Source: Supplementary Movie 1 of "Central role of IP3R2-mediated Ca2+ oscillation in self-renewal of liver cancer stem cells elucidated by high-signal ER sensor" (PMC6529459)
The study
The authors compare calcium signalling in cultured human liver cancer cell lines, and test whether it matters for the self-renewal of liver cancer stem cells. Hep-12 is a line enriched in cancer stem cells; Hep-11 is a liver cancer line from the same patient.

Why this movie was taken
It belongs to the first set of experiments, in which cells are given different stimuli and their calcium is followed. Here Hep-12 cells are given 40 µM ATP. It is a single panel. Green is most likely Fluo-4, a dye loaded into the cells that gets brighter when calcium in the cytosol rises; the movie caption does not name the dye, but the text cites this movie with the Fluo-4 recordings. Confocal microscope, 40× oil objective. The printed clock runs from 0 to 598 s over 300 frames, so about 2 s per frame. The moment ATP is added is not stated. Scale bar 20 µm. A companion movie shows Hep-11 cells given the same ATP dose.

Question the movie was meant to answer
How does calcium in Hep-12 cells change over time when they are given ATP, and does it differ from cell to cell?

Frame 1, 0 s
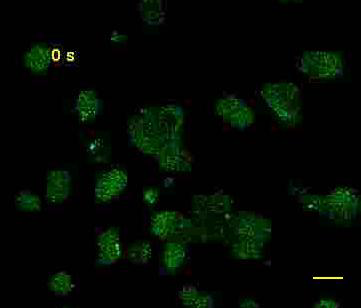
Hep-12 cells, a liver cancer line enriched in stem-like cells, keep cytosolic calcium very low by pumping it into the endoplasmic reticulum (ER) and out across the plasma membrane. Extracellular ATP can break that balance. In other cells, including hepatocytes, it binds P2Y receptors, which act through Gq and phospholipase C to make IP3, and IP3 opens calcium channels in the ER; P2X channels and store-operated channels can add entry from outside. Because calcium both promotes and later inhibits IP3 receptor opening, while pumps refill the store, a constant dose can produce one transient or repeated spikes. Giving 40 µM ATP tests which pattern each Hep-12 cell produces, and whether the cells agree.

The cells are probably at rest now: Fluo-4 is dim to moderate in nearly all of them, and none stands out with a cell-wide flare, although one frame cannot show whether ATP is already present. They lie singly or in small clusters, some compact and others broadly spread. The spread cells are dimmest, which need not mean less calcium, since Fluo-4 brightness also depends on dye loading and cell thickness. A few bright specks are probably dye trapped in organelles or debris. Each cell is therefore best compared with its own baseline.

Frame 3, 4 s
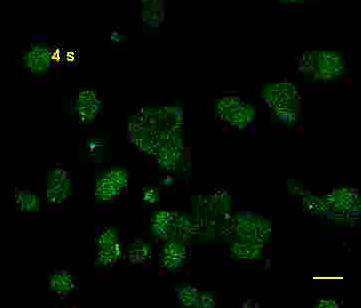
The Hep-12 cells hold their resting calcium over these 4 s: no cell's Fluo-4 signal rises as a whole above its own starting level. The fine grain inside each cell reshuffles from frame to frame without building or spreading, so it is compression noise rather than local calcium puffs. Leak of calcium into the cytosol and its removal by pumps are therefore probably still in balance.

This fits cells that have not yet met ATP, but it does not prove it. In other cells, the P2Y–IP3 route often needs several seconds before the ER releases enough calcium to see, whereas P2X channels open within milliseconds, so a strong P2X response would probably already show if ATP had arrived. Four seconds is also too short to rule out slow spontaneous spiking, but it begins the baseline for each cell.

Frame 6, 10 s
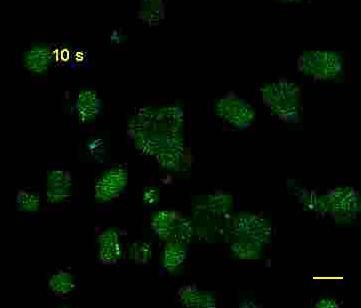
The Hep-12 cells stay at resting calcium through 10 s: in each cell, compact or spread, Fluo-4 wavers around its own starting level, and no rise is sustained from one frame to the next or crosses a whole cell. Calcium leak and pumping therefore probably still balance.

The longer quiet stretch says slightly more than the first 4 s did. If 40 µM ATP had been in the dish from the start, at least some cells would probably have begun releasing ER calcium by now, since P2Y responses in many other cells appear within about 10 s. ATP has more likely not reached the cells yet, though slow mixing or weak receptor coupling would look the same. No cell has fired spontaneously either, but spikes spaced tens of seconds or minutes apart could still be missed.

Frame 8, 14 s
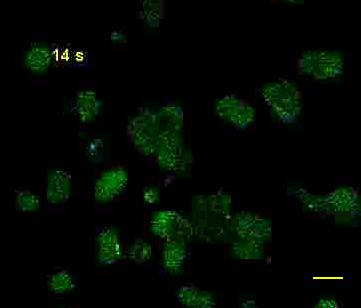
The Hep-12 cells are still at resting calcium at 14 s: no cell's Fluo-4 signal climbs as a whole, and the small changes in the oval cell and in the cluster below it are no larger than the flicker between neighbouring frames. Release and entry of calcium have not visibly outrun the pumps, so ATP has probably not yet reached the cells or not yet triggered a response.

What the longer baseline adds is that the differences between cells hold steady. The compact oval cell and the brightest member of the cluster stay brightest, while the broadly spread cell nearby stays dim. Had the bright cells been caught partway through a brief calcium spike, they would probably have started to fade by now. Their brightness more likely reflects thickness, dye loading or a steadily higher resting calcium, which a single-wavelength dye such as Fluo-4 cannot separate.

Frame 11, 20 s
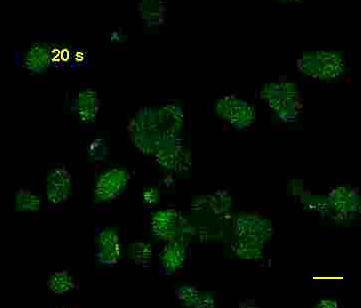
The Hep-12 cells still hold resting calcium at 20 s, with no sign that ATP has opened a release or entry pathway. Fluo-4 in the compact oval cell and in the brightest cell of the cluster dips and recovers without a trend. The lower member of that cluster looks slightly brighter now, but it was dimmer at 16 s, so this is within its flicker and is not yet a response.

Neighbouring cells also show no ordered spread of signal. In other epithelial cells, a disturbed cell can release its own ATP and raise calcium in the cells around it, or pass IP3 to them through gap junctions. Nothing like that is visible here, even where cells touch, so there has been no obvious handling-induced wave in these 20 s. If ATP is added later, each cell's response can be judged against this quiet stretch, although slow or rare spontaneous spikes remain possible.

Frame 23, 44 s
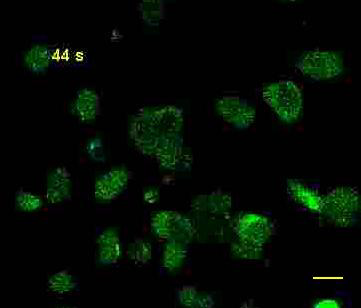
Several Hep-12 cells have begun releasing or admitting calcium faster than their pumps remove it, probably because ATP has now reached them. Between 40 and 44 s, Fluo-4 jumps in a slender, formerly almost invisible cell, in a cell at the lower edge of the field, and in the upper part of the broad cell beside the cluster; a small cell at the far left and a cell in the upper right rise more modestly. The responders are scattered, with quiet cells between them, which fits a stimulus arriving through the medium better than a wave passed from neighbour to neighbour. P2Y–IP3 release is the likely route, but P2X entry is not excluded.

One cell had already flared alone at 28 s, dimmed markedly by 32 s and was near baseline by 44 s. It was either an early responder or a spontaneous spiker; its quick decay shows effective calcium clearance. Most other cells, including the compact oval one, remain at rest, so sensitivity or delay already differs between cells.

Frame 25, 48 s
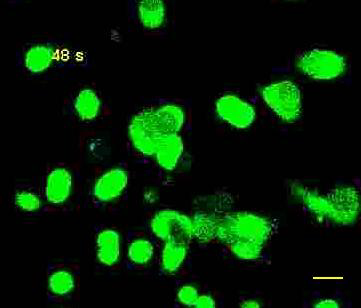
Nearly every Hep-12 cell now floods its cytosol with calcium, so ATP has almost certainly arrived and its receptors are widely shared. Most cells, including the compact oval one, flare by 46 s. The remaining quiet ones, such as the far upper-left cell and the pair at the lower edge, jump by 48 s. This all-or-none rise suits IP3 receptors, where released calcium promotes further release, though P2X entry could add to it. Late cells lie among early ones without a front, so their delays probably reflect local ATP arrival or differing receptor coupling. The 44 s differences were therefore mostly delay, not failure to respond.

In the angular upper-right cell, Fluo-4 brightens at 46 s as a crescent with a thin rim around a dark round interior, and the interior fills 2 s later. The interior could be a nucleus filling through its pores, or a second rounded cell that responds slightly later; without a nuclear marker these frames cannot tell them apart. A few faint, small or thin bodies barely respond; some may be debris, dying cells or late responders. Many cells saturate the detector, so peak heights cannot be compared.

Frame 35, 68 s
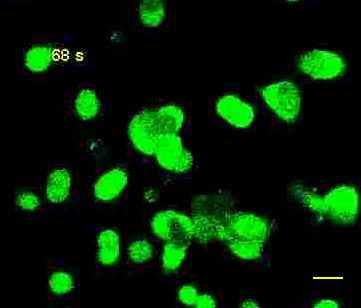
Most Hep-12 cells hold calcium well above rest for at least 20 s after the ATP surge, so release or entry still keeps pace with the pumps; saturated Fluo-4 could hide a partial decline. The faint cell on the lower side of the central cluster jumps between 48 and 50 s, so it was a late responder, not one of the non-responders I described. At the right, the round cell also fills by 50 s. The slender cell beside it, among the first to rise, loses signal in its thin outer end by 50 s but keeps its main part bright at 68 s.

Many separate cells now take a first dip together. Several at the lower left, the far upper-left cell and the two-lobed cell sink to a low near 58 s and jump back within about 2 s, by 60 s; some are dimmer again at 68 s. The left half of the oval cell at the upper right rises between 54 and 56 s while the others fall, which argues against a field-wide focus or brightness change. These look like first oscillations, with IP3 receptors closing and reopening, and their shared timing probably comes from the nearly simultaneous surge. The swings need to repeat before that reading is secure.

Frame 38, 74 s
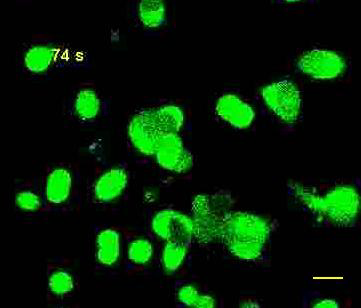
Some Hep-12 cells are now probably cycling their calcium rather than holding a plateau. In three separate cells at the lower left (the small one, the upright oval and the round one near the lower cluster), Fluo-4 stays reduced through 70 s, then jumps cell-wide by 72 s and holds at 74 s. Following the rebound at about 60 s, this second rise about 12 s later strengthens the oscillation reading, as expected if IP3 receptors reopen after brief inhibition. Their near-synchrony without contact is probably inherited from the surge, which started them within about 2 s of each other; a shared disturbance such as flow or focus is less likely, since many other cells do not change.

Beside the lower cluster, a compact body at the edge of the faint spread area flares between 68 and 70 s and is clearly fading by 74 s, so its calcium clears within seconds. It did not rise in the surge at 44–50 s, so this is its first visible response, more than 20 s after its neighbours. Slow receptor coupling, or a weaker stimulus reaching it, could explain the delay.

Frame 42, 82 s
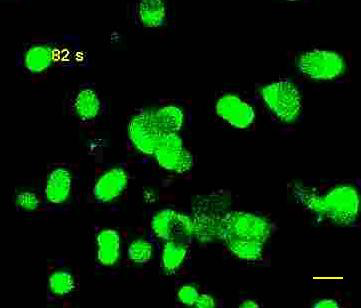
Some Hep-12 cells are now repeating calcium spikes, each increasingly on its own timing, which supports independent oscillators. The three lower-left cells that jumped together by 72 s are drifting apart: the upright oval falls fastest and is already refiring by 82 s, the round cell is only levelling off, and the small cell is still losing Fluo-4 signal. A rise within about 2 s followed by a slower fall fits regenerative IP3-receptor release, then receptor closure while pumps return calcium to the ER and out of the cell.

The two-lobed cell next to the round one dips slightly at 78 s but is bright throughout by 82 s, while its round neighbour stays reduced. At the lower edge, a dim cell jumps between 76 and 80 s, its fourth rise at intervals of roughly 10–12 s. These opposite changes make a shared flow or focus disturbance unlikely as the main cause.

The compact body beside the spread cell is down to about a fifth of its flare by 76 s and at its resting level by 80 s, confirming rapid clearance. Many other cells stay bright, either on a sustained plateau or with swings hidden by saturation.

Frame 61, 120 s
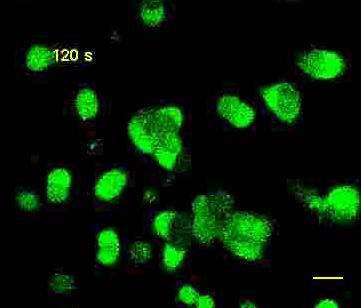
Some Hep-12 cells are now in sustained calcium oscillations, each with its own phase, while others settle. The lower-left round cell is bright through 102 s, drops by 104 s, refires cell-wide between 110 and 112 s and is dim again by 118–120 s. The upright oval cell reaches low points near 102 and 112 s, and is low at 112 s just as the round cell is high, so flow or focus cannot explain both. Repeats of roughly 10–12 s fit IP3 receptors cycling between opening and inhibition while pumps clear calcium; ER refilling, perhaps helped by store-operated entry, would keep the spikes going.

Beside the lower cluster, the lower left of the faint spread area brightens around 110 s and again by 120 s. The compact body above it fires at 88 s and again at 120–122 s but not at 110 s, so these are probably two cells. Within the cluster, the arc beside the dark interior falls to background by about 100 s while the crescent next to it stays bright, so one has left its plateau and the other has not.

Other cells are damping: the central cluster's late responder makes weaker rises up to 102 s and then falls close to background, and several plateau cells are moderately dimmer. Receptor desensitisation or store depletion is likely, though bleaching could contribute to the slow decline.

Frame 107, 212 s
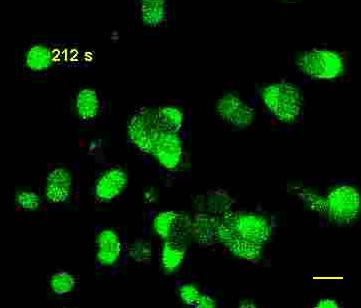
Many Hep-12 cells still oscillate at 212 s, nearly three minutes after the surge, each with its own rhythm. The upright oval cell fires around 190 and 202 s, roughly every 12 s. The round cell nearest the lower-left corner and the large round cell at the right peak near 190 s and again by 208 s, about 18 s apart. The round cell beside the two-lobed one runs at a similar 16–18 s but out of step, firing at 184 and 202 s. Cells given the same dose therefore keep different intervals and phases, as is also known in HEK293 cells [PMC12373179]; different receptor numbers, IP3 levels or refilling rates could set them.

Near the angular upper-right cell, one lobe of a two-lobed body flares by 202 s while the other stays dim, so these are probably two touching cells that do not share spikes.

The repeated bright peaks argue against complete desensitisation or store exhaustion in the oscillating cells; store-operated entry probably helps refill the ER. The lower left of the faint spread area also still cycles about every 10 s and is only in a trough at 212 s. Others, including the tilted oval cell, stay high with at most small ripples.

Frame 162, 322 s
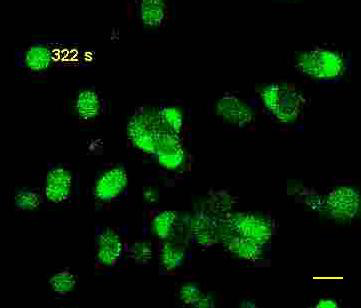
More than four minutes after the surge, many Hep-12 cells still fire calcium spikes, but now return close to their own low level between them, so pumps clear calcium effectively and the stores still refill. The lower-left corner cell stays dim through 314 s, fires cell-wide by 316 s and is dim again by about 322 s. The round cell beside the two-lobed one is fading from its spike at 304 s, long before the upper lobe of that neighbour peaks at 316 s, and again one lobe of the pair beside the angular cell flares alone (308–312 s), so timing remains private to each cell.

The angular cell's round interior flashes at 306–308 s and is dark by 316 s, yet the crescent around it stays steadily bright. A nucleus should follow its own cytosol, so the interior is more likely a separate, oscillating cell lying against a cell that holds a plateau.

In the lower cluster at 312 s, an arc and a thin rim light together around the dark interior and fade together by 320 s, so these are probably one cell with a large vacuole or poorly loaded nucleus. The body below it starts rising at the same time but peaks later, at 316 s, so it is probably a neighbour. The upright oval now swings little, whereas the tilted oval still holds a plateau.

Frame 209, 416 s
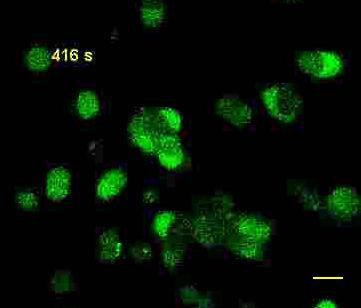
Hep-12 cells still fire calcium spikes more than six minutes after the surge, so receptor signalling and store refilling persist, but some oscillators have slowed. The lower-left corner cell, which repeated every 16–18 s near 200 s, now fires at 352 and 392 s, is dim by 400 s and has not refired by 416 s. Falling IP3, from receptor desensitisation or ATP breakdown, or slower refilling could lengthen its pause.

Slowing is not shared by all. The large round cell at the right still fires about every 20 s, reaching near detector saturation by 404–406 s and clearing by 412–414 s. The far upper-left cell, bright with only small swings for most of the recording, now gives full spikes near 386 and 408 s with a return close to rest between them, as expected if a strong stimulus weakens from plateau into spiking range. The two lobes of the two-lobed body peak at 396 and 402 s, so they too are probably separate cells.

The angular cell's interior flashes at 396 s and is dark by 404 s while its crescent hardly changes, again favouring a separate cell. In the lower cluster, arc and rim light around the dark interior at 394–396 s while the body below stays quiet, which supports two cells. The tilted oval still holds its plateau.

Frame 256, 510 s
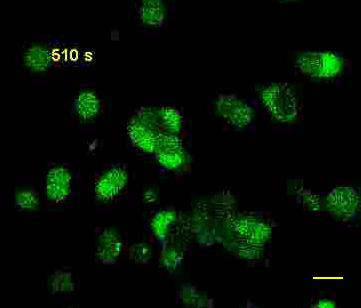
Hep-12 cells still fire calcium spikes at least seven and a half minutes after the surge, so IP3 signalling and store refilling have not run down in these oscillators. The lower-left corner cell is active: it fires at 438 and 486 s and is dim by about 494 s, so its quiet at 416 s was a longer pause, now 46–48 s, and not a stop. The two-lobed body near it peaks at 488 s in both lobes, while its small round neighbour stays dim. The far upper-left and large right-hand cells peak near 494 s. One lobe of the pair beside the angular cell starts rising at 492 s and fades by 508 s; its partner peaked earlier, near 478 s, and is dim by then.

In the oval body at the upper right, the dimmer half now gives separate spikes (470, 488 and 508 s) while the other half stays on a bright plateau, so this is probably two cells with different responses.

At 490 s the cell around the dark interior beside the lower cluster lights as an arc with a nearly continuous rim, while the body below stays dim. The interior itself brightens only slightly, so a vacuole or a poorly loaded nucleus remains possible. This cell keeps firing roughly every 45 s without obvious slowing. The tilted oval keeps its plateau.

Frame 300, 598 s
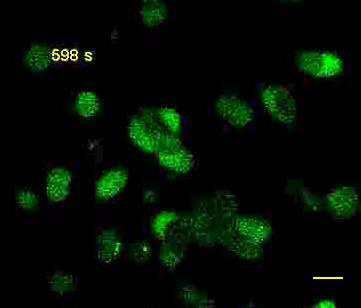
Hep-12 calcium oscillators are still firing when recording ends, over nine minutes after the surge, so IP3 signalling and ER refilling probably persist. Each follows its own timing: the lower lobe of the two-lobed body is already fading, with its upper lobe quiet, when the lower-left corner cell jumps between 578 and 580 s; the far upper-left cell is bright at 584 s, and the large right-hand cell peaks at 588–590 s. Rises still take seconds or less and peaks still come close to saturating Fluo-4; the corner cell is dim again by 588 s, so clearance has not failed. In the upper-right oval, the dim half fires at 596 s while its bright half does not change, and the angular cell's interior flashes at 584–586 s without a matching rise in the crescent around it.

In the lower cluster, the body below the dark interior spikes at 582–584 s while the arc and rim stay silent and the outer crescent stays bright, so at least three neighbouring cells there behave independently. The central cluster's late responder, quiet for most of the recording, rises again at 592 s.

One ATP dose thus gave a near-universal surge, then different patterns: oscillation, a sustained plateau as in the tilted oval, or decay. This movie alone cannot show which channels sustain them.

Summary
Hep-12 cells probably detect ATP through P2Y receptors, which drive IP3-gated calcium release from the ER; pumps then clear the cytosol, and store refilling permits another release. Fluo-4 stayed near baseline through 24 s, one cell flared alone at 26–28 s, and a near-universal surge followed at 44–50 s. Many cells stayed high at first, then separated into oscillators (roughly half of the cell bodies), sustained plateaus or decaying responses.

The kymograph follows the small round cell beside the two-lobed one. Its surge carries brief dips until about 116 s, so early spikes seem to ride on, and partly merge into, a raised level. It then fires 15 separate spikes between about 124 and 540 s. Their spacing grows from 14–16 s to 28 s by 328 s, then to 58, 66 and 88 s, yet each still lasts about 6 s at half height. This cell therefore slows rather than showing an obvious weakening. Others still fire at 580–596 s.

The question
The movie clearly shows the time course: rest (0 and 20 s), surge (46–50 s), a high phase with early cycling (74 s), then repeated spikes for over nine minutes. It also clearly shows differences between cells. At 212 s the small round cell is dim while the large right-hand cell is bright; the tilted oval holds a slowly declining plateau with small ripples; the central late responder falls after 104 s and fires only rarely afterwards. One compact body gives its first spike at 70 s and its last clear one near 122 s. Spike timing differs even among touching cells. In the companion Hep-11 movie, the same dose gives one rise and a slow decline, with no second spike of the size counted here in 33 regions followed.

The answer is only partial for size and cause. Saturation hides early peak heights, the addition time is unmarked, there is no vehicle control or receptor block, and one field per line cannot measure how variable the lines are.

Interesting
1. Slowing is cell-specific. The kymograph cell lengthens its interval about sixfold and the corner cell from about 16 to 50 s, with spike duration almost unchanged. The large right-hand cell changes only from about 18 to 24 s, and the ring-shaped cell around the dark interior stays near 45 s. The far upper-left cell starts full, regular spikes only near 386 s. A common fall in bath ATP cannot explain this alone unless cells differ in sensitivity. In models of HEK293 cells, IP3 level and recovery from the feedback that ends each spike set the interval [PMC12373179]. Continuous ATP perfusion, an ectonucleotidase inhibitor, or removal of external calcium would separate these.

2. Touching cells keep private rhythms. The pair beside the angular cell spikes one lobe at a time (202, 308–312 and 492–508 s), one half of the upper-right oval spikes while the other holds a plateau (596 s), and the angular cell's round interior spikes while the crescent around it stays level (308 and 584 s). That interior is therefore more likely a second cell than a nucleus. Gap-junction coupling is probably too weak to share spikes, though the halves of the two-lobed body sometimes fire nearly together (460 and 488 s). A membrane and nuclear stain with dye transfer would test it.

3. Cells start in step and then drift apart. At least eight rise together at 60 s, about 12 s after the surge, but timing is uncorrelated across the group by 70–90 s. The stimulus probably sets the first phase, after which each cell's own interval takes over. A second ATP pulse should realign them if so.

